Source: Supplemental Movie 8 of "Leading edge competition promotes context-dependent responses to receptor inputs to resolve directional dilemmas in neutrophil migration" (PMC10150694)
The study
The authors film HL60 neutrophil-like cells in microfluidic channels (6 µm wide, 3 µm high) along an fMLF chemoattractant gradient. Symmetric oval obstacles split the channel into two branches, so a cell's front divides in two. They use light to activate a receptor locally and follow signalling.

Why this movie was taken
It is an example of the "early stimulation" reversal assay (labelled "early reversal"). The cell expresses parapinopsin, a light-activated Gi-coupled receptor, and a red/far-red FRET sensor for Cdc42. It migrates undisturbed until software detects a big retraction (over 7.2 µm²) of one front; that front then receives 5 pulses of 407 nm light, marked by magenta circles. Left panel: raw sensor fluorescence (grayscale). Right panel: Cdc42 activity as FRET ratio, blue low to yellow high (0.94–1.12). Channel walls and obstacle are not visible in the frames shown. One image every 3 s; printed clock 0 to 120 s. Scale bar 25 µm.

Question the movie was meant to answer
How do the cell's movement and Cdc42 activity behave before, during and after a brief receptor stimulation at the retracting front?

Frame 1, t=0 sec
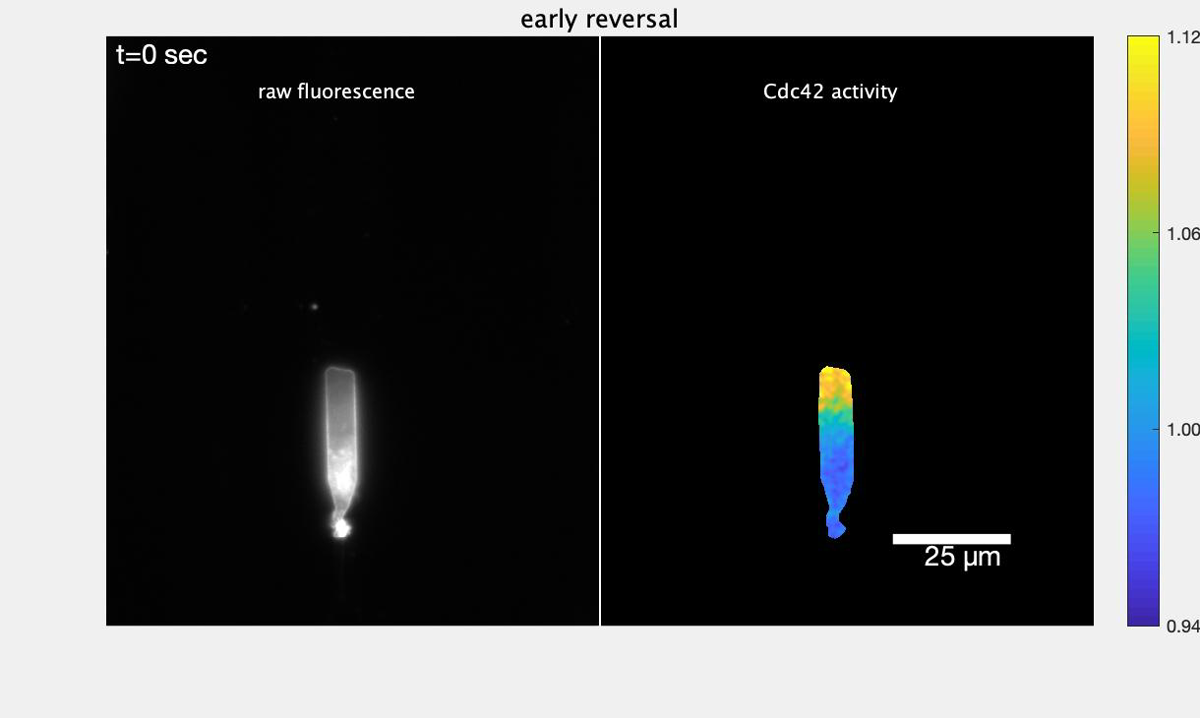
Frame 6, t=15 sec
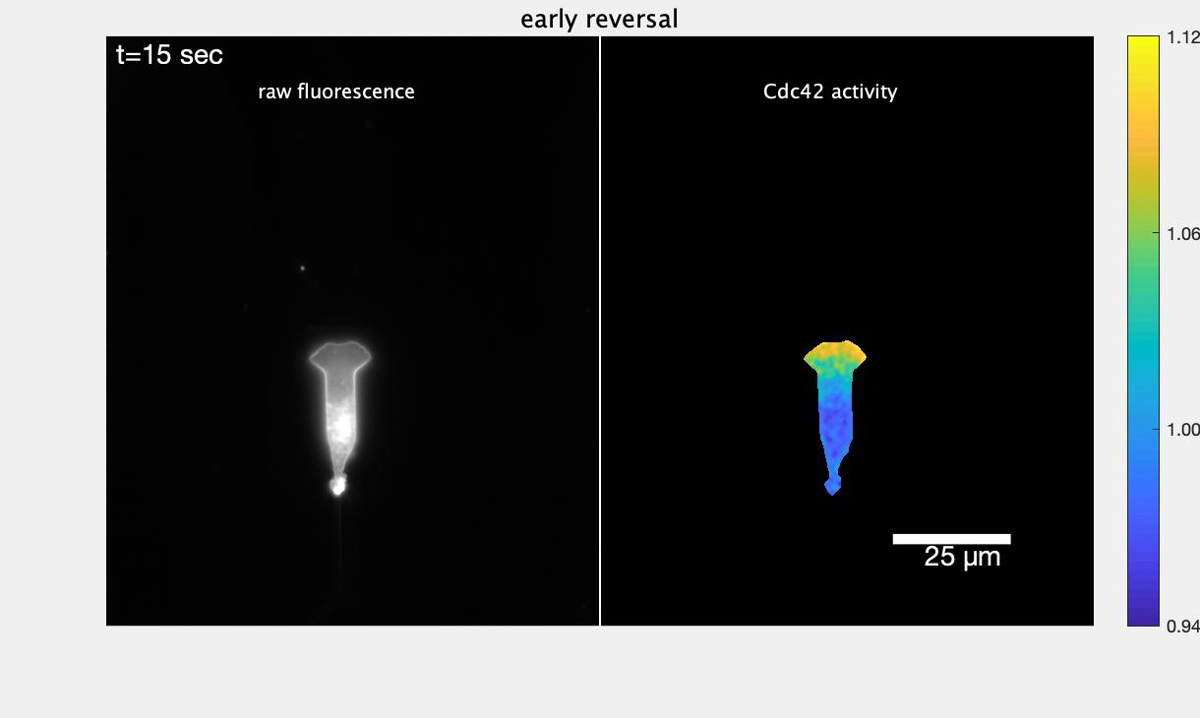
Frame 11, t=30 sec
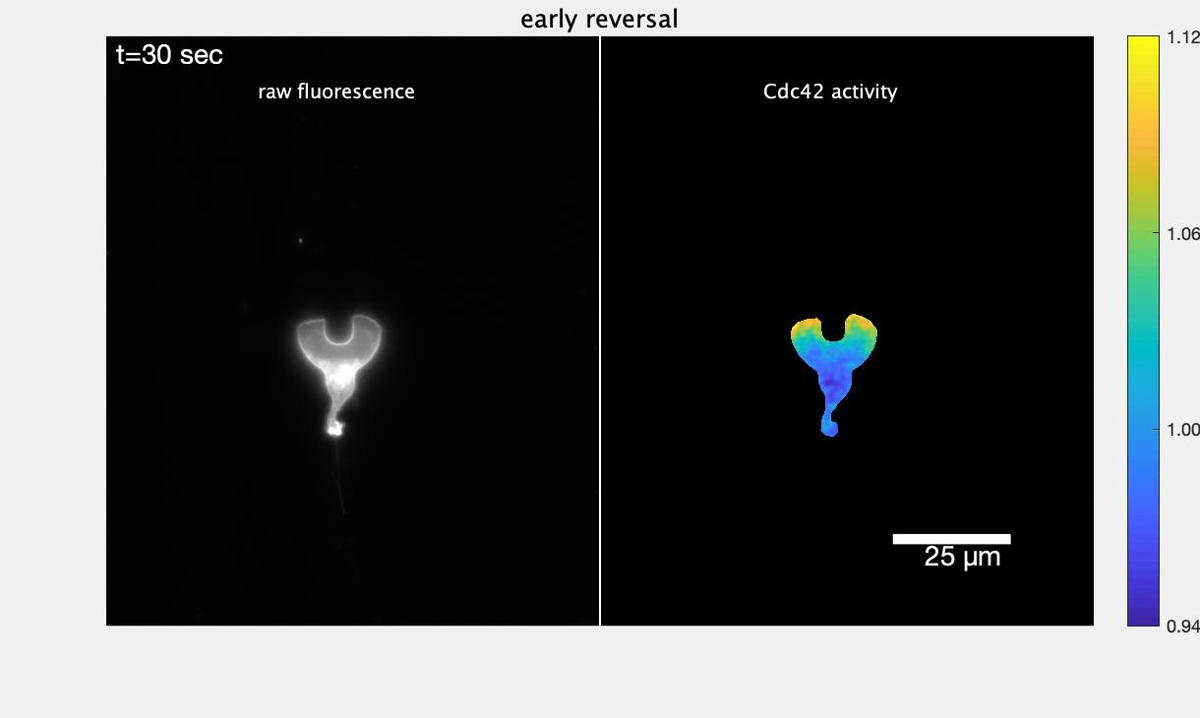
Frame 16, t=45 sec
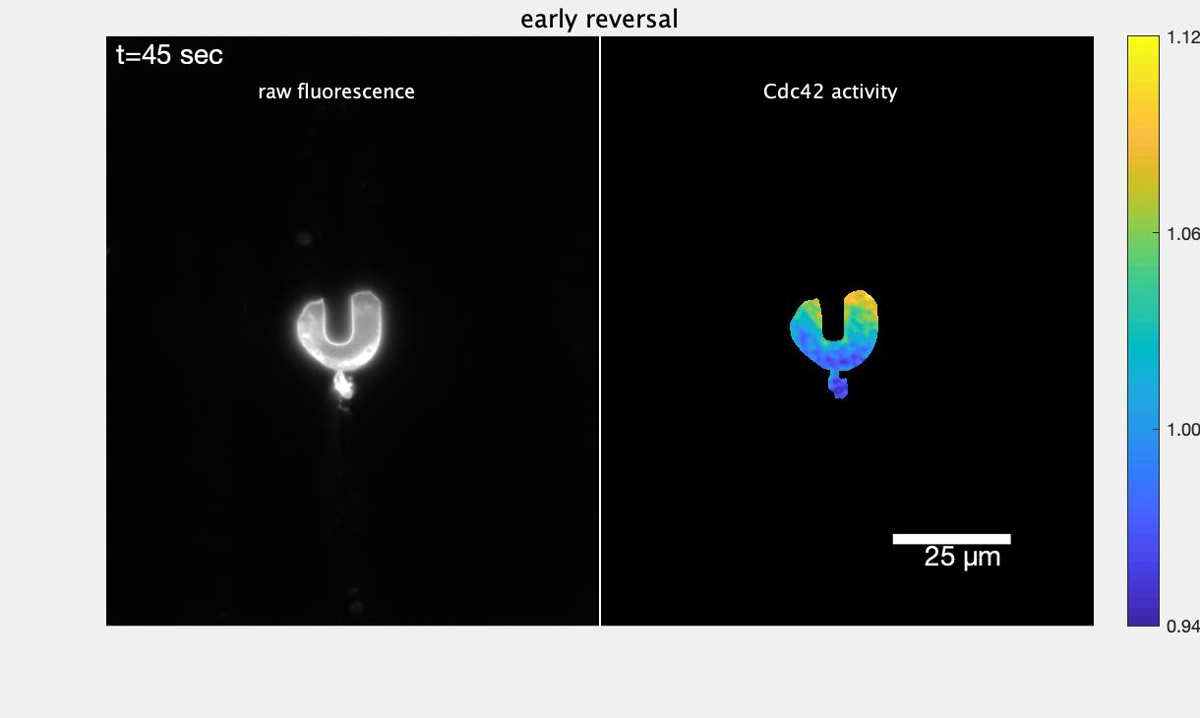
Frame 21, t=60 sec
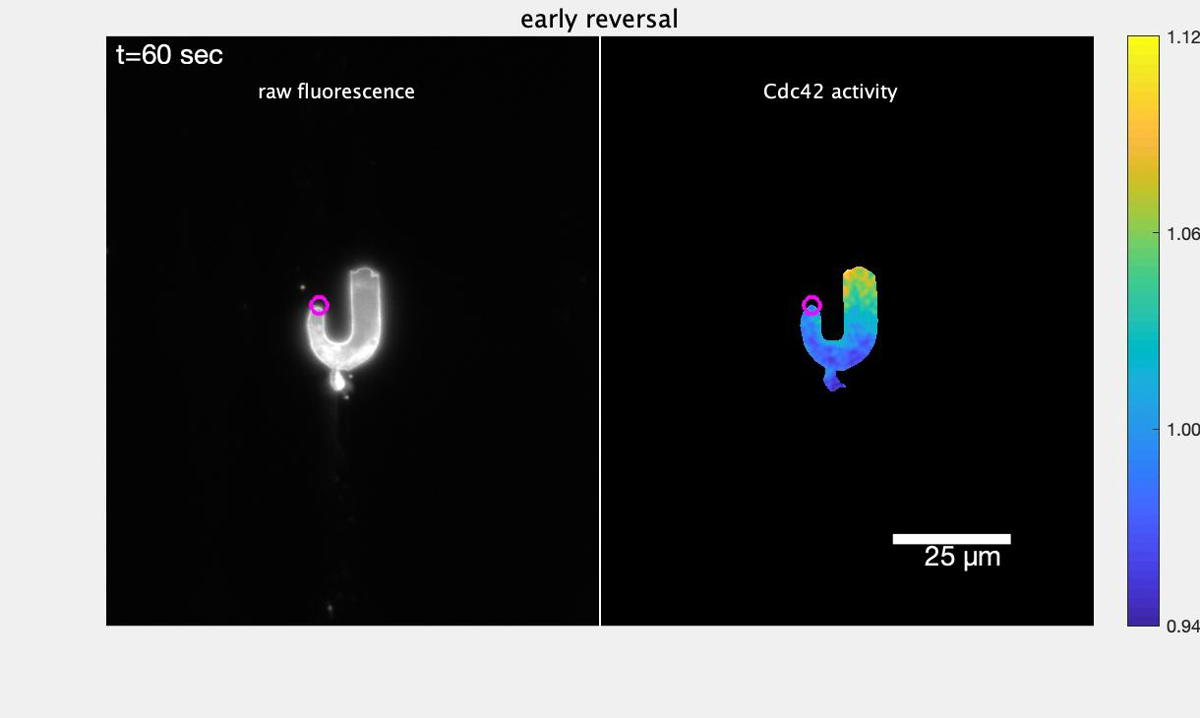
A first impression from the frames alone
A speck ahead of the cell reports fluid flow: pushed forward while the losing arm advances, swept back as that arm fails. Seen: the speck starts about 12 µm ahead of the front. By 39 s it has moved about 15-17 µm away, at about the speed of the leading edge. It then hovers until about 51 s. Between 51 and 60 s it comes back about 9 µm toward the losing arm, although that arm's tip has withdrawn only about 1.5 µm. It pauses at about 60-75 s and moves further rearward by 90 s. Its sharpness varies and it jitters sideways by 1-2 µm, as a particle diffusing in a 3 µm high channel would. Inference: it is a tracer of channel fluid. A cell that fills its channel acts as a leaky piston, so two advancing arms push fluid up both branches. Once one arm stalls and thins, the winner can drive fluid round the obstacle and back down the loser's branch. That return flow would press on the failing arm and carry chemoattractant, so the fronts could be coupled through the fluid outside the cell as well as by tension or polarity factors inside it. Established: neutrophil-like cells in branched channels are sensitive to hydraulic resistance. The pause at 60-75 s, when the winner advances well, does not fit simple flow and suggests temporary sticking. One particle with Brownian motion makes this tentative.

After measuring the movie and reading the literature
Drifting specks trace fluid in the losing branch
A free speck ahead of a channel-filling immune cell is pushed forward while both arms of the cell advance and later drifts back down the losing arm's branch, but whether the winning arm drives that return is not shown.

What could not be shown comes first. A test of whether the return is driven by the winning arm gave no attribution: over 18 windows from S8 and S9, particle motion is not tied to growth of the other arm (r=-0.24) or change of its own arm (r=-0.03). Whether flow affects the cell's decision cannot be tested here.

The observation itself stands. The speck leads the cell by 12-17 µm and is carried forward 16.6 µm in 39 s, at arm speed. It drifts back 3.7 µm as the left arm stalls, then 9 µm in nine seconds, when the left tip has hardly moved but the arm thins and the right arm advances. Diffusion at the measured step size rarely gives the forward run or the full return; the nine-second return alone is modest evidence. Neighbouring specks exclude stage drift.

Three cells have a tracer in the losing branch. Forward carriage is seen in 3 of 3 and some later rearward motion in 3 of 3. Return before the losing tip withdraws is seen in 2 of 3. In S9 the particle returns 9.9 µm while the left tip still creeps forward and the right arm gains. S7 speaks against a simple drive: its particle falls about 24 µm while the winner is nearly still, then rises again with little arm growth. Its trunk particle also moves against its cell. Fluid in these channels therefore moves for other reasons too; dead-end reservoirs are shared by three channels, so other cells are plausible sources.

In S8 two details fit a loop round the obstacle. A particle behind the cell moves forward 6.5 µm during fast retraction, as if the space refilled from behind. It then has no net motion while the left speck returns 13 µm. This is inference from two particles, and volume balances fail in several segments.

That neutrophils push beads ahead, also at bifurcations, is known from PMC7220926. What may be new is only the motion back down the losing branch of the same cell. The source paper's Figs 1, 5 and 6 and Supplementary Fig. 2 and its searched text do not report it.

I keep the fluid-tracer reading (0.85), hold the winner-driven loop at 0.45 for S8, and give coupling of the fronts through outside fluid 0.07. Added beads, with rejoining and dead-end branches, would decide.

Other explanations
1. Flow from outside the cell, e.g. cells in the other channels sharing the dead-end reservoir (Fig. 1A). FOR: S7's large movements with its cell nearly still; S9's neighbour-channel specks move up then down. AGAINST in S8: neighbour specks show no matching reversal. About 0.25 as the main cause of the S8 return; likely a contributor elsewhere.
2. Refill of a thinning or retracting arm, no winner push. FOR: the S8 arm thins at 51-60 s; S7's particle drops fast at frames 50-53 as its left arm collapses. AGAINST: little return during fast retraction in S8; return before tip withdrawal in S8 and S9. About 0.2.
3. Brownian motion: unlikely for the whole S8 track, but the 9 s return alone is weak (0.007-0.024) and the S9 return has p 0.0007-0.05 depending on D. About 0.06.
4. Effect of the 407 nm spot: coincides with pulses from 54 s. AGAINST: drift starts at 39-54 s and outlasts the pulses; in S9 light is on the other arm. About 0.03.
5. Attachment to cell or wall: not before 87 s; snagging on the fibre at 87-102 s is possible. About 0.04 overall.

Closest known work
PMC7220926 (opened). Same: neutrophils in 3x5 and 5x5 µm channels push red cells and 2 µm beads ahead at similar speed, also at bifurcations (28 µm cell, 23 µm bead; N=5); the authors infer that neutrophils are relatively impermeable and raise hydraulic resistance, and warn that bead speed is only qualitative. Differs: the bead is in the branch the cell enters. Left as possibly new: motion of tracers back down the losing branch of one two-armed cell (3 cells here), sometimes before its tip withdraws (2 of 3).
PMC10150694 (source, opened): same cells and device; no flow reading found.
PMC11495937 (abstract only): imposed fluid forces reverse tightly confined cells; external flow, different assay.

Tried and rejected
- Sealed-piston model (displacement = arm area/width): only partial; no significant positive correlation for the S8 trunk, S9 late-left or S5 trunk particles, and S9 early-left fits its own arm only.
- Pooled own-arm versus other-arm regression: no attribution possible.
- S7 automatic path linking in a check locked onto the cell edge; discarded and replaced by the detections plotted in a check, read by eye.
- A check trackers jumped (S8 left) or stuck (S9 left) and were replaced; a check tip columns are invalid and replaced in a check.
- S7 trunk particle may be tied to tail fibres; not used as support.
- Wall sticking as cause of the 60-75 s pause: rejected, because x moves about 4 µm.

